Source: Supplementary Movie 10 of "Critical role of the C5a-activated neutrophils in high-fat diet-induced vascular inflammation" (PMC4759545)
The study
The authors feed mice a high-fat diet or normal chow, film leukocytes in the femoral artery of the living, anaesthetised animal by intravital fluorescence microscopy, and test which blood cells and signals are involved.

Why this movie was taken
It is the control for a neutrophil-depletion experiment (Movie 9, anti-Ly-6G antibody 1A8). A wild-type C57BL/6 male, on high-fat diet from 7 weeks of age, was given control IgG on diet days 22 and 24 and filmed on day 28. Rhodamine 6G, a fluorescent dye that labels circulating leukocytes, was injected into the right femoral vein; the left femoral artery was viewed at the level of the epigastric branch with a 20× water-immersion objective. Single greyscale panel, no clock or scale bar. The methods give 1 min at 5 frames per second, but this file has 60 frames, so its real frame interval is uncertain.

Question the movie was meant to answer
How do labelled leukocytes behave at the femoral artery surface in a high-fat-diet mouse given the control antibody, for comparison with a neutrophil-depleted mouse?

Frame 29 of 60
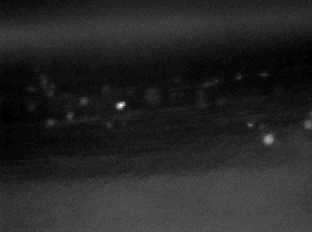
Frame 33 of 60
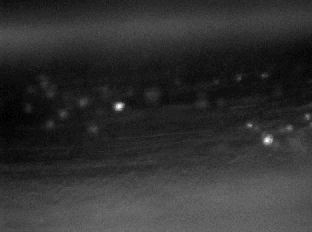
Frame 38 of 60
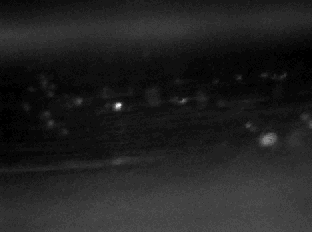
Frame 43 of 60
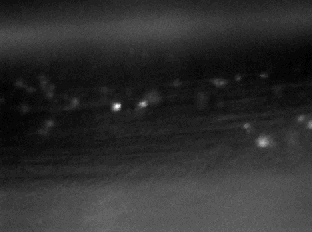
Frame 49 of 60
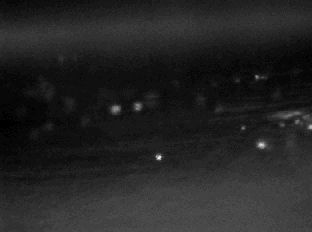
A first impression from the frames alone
One roller passes a held cell, then slows almost to a stop just downstream of it. Seen: this cell takes its longest steps around frames 31-36 and pauses near frames 38-39. It passes close to the lower-left adherent cell at about frames 41-43, then moves less and less. By frames 51-60 it barely moves beyond the wall shift shared with that neighbour. The notes treated the first near-stop as a pause and did not follow the later slowdown. Inference: this is the longest rolling-to-near-arrest sequence in the film. Bonds may be strengthening, or low shear in the neighbour's wake, cell-cell contact or a local adhesive patch may be slowing it. Identity across omitted frames is probable, not certain.

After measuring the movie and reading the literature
A rolling white cell slows beside another
In a mouse artery, one white blood cell (one of one lasting case) rolls in jumps past a stuck cell and then slows to a crawl about 10 to 14 micrometres further on; whether the stuck cell matters was tested with too few events to tell, and ordinary rolling turning into slow rolling is enough to explain it.

The tests needed to blame the neighbour came out undecided, and blocking adhesion molecules cannot be done on a film. What is certain is one cell's motion.

A white blood cell rolling on an inflamed artery moves in starts and stops as bonds form and break, and may then slow and stick. The question was whether one cell's late slowdown is tied to a stuck cell it had just passed.

The sequence is real. I located the cell in all 33 frames from 28 to 60, with a continuous line from frame 35. It rolls at about 4 pixels per frame, leaps 12-13 pixels twice at frames 33-35, almost stops at 35-36, and creeps on at 2.3. It comes level with the neighbour near frame 42, 7.8 pixels away, speeding up to 7.5, then slows to 1.45, 1.0 and 0.34 after wall correction. Relative to the neighbour it still creeps at 0.305±0.022: slow rolling, not arrest. The first reader's outline holds, but the pause is at 35-36 and the burst while passing was missed.

The cause is untested. Of four passers of this neighbour, one stayed; one sped up and was lost, and two bright ones were gone within frames. Our cell had also braked upstream of it. Of six slowdowns found in two films, three began with no held object just upstream. But three did, all in this film: 3 of 5 here, against 29% of 126 moving steps. That leans towards a neighbour effect without establishing it, and one of the three objects is a blur. In six films only five passes could be scored; four were slower afterwards, one below half speed, against 53% and 14% at sham sites. Elsewhere the fast-to-slow change was rare: 1 of 27 fast-start tracks in five other films. A sticky patch remains possible, because two earlier passers lost speed at nearly the same spot.

The paper pools rolling and adherent cells into counts. Fig. 2b appears to use a frame of this film, the cell visible but unmarked; Figs 1 and 3 also give counts. Jump-wise neutrophil rolling is documented (PMC4928115), and chamber work describes tumour cells caught downstream of a stuck neutrophil (PMC3281875).

Verdict: a well-tracked single example of rolling becoming slow rolling, an ordinary event; the link to the neighbour can be neither shown nor excluded. Frame timing is unknown and scale is inferred, so physical speeds are not given.

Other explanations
1) Neighbour causes the slowing (wake shelter or transient contact). For: closest approach about one spot width; mean speed 3.6 px/frame at 4-24 px upstream, 0.97 at 4-24 px downstream; 3 of 5 slowdowns in this film began downstream of a held object, including a cell at (38,92) to (25,95) next to the adherent cluster, which is therefore not a counterexample. Against: acceleration abreast, braking upstream, 3 of 4 passers of this neighbour left, 3 of 6 slowdowns had no such object. About 15%.

2) Local adhesive patch at x about 31-35. For: the frame 20-23 passer paused at x 34-33, the frame 24-28 passer was last seen at about 31, our cell ended there. Against: those two left within 1-2 frames, were 4-5 px to the side, and the second one's last point is dim. About 10%.

3) Drift, frame timing or field-wide flow drop. Drift was measured and removed. Another roller sped up (1.0 to 1.5 px/frame) as ours slowed, so uneven frame timing alone does not explain it; but three other cells also slowed around frame 50, so a small shared flow change remains possible. About 5%.

4) Cell swapped: ruled out from frame 35 by the continuous track.

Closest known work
Nearest, opened at passages: PMC3281875, flow chamber and simulation. It states that moving tumour cells tend to be captured by an adherent neutrophil on its downstream side, and that drag falls when the cells touch. Same: a moving cell held just downstream of an adherent leukocyte. Differs: tumour cell plus neutrophil, in vitro, with collision. Left as new: only that one leukocyte did something similar-looking in a living artery, cause untested.

PMC4928115, opened at passages: mouse neutrophils on P-selectin make microjumps when tethers break. Same: jump-and-slow rolling. Differs: in vitro, tethers seen; steps here are about 5-10 µm.

PMC3098847, opened at passages: femoral-artery intravital work; passages returned held no track or neighbour analysis.

PMC3392659, PMC3983478: not opened; reviews of rolling and chemokine-driven arrest.

Searches for in vivo secondary capture gave no direct match in this index.

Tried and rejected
Automatic tracking of the cell failed at the 33-35 jump and was discarded; it also failed on other cells. The pass test found 5 passes over six films and missed the two bright passers of this neighbour, read by hand. The slowdown-location test has 6 events, four found by hand in this film, so selection is possible. One cell I first counted as slowing without a neighbour turned out to have a held cell 21 px upstream; I withdrew it. Single-frame vertical shifts of 1-3 px remain. Three Movie 13 cells seemed to slow near x about 205, but tracks end there; not followed up. C5aR-antagonist and normal-chow movies were not opened.

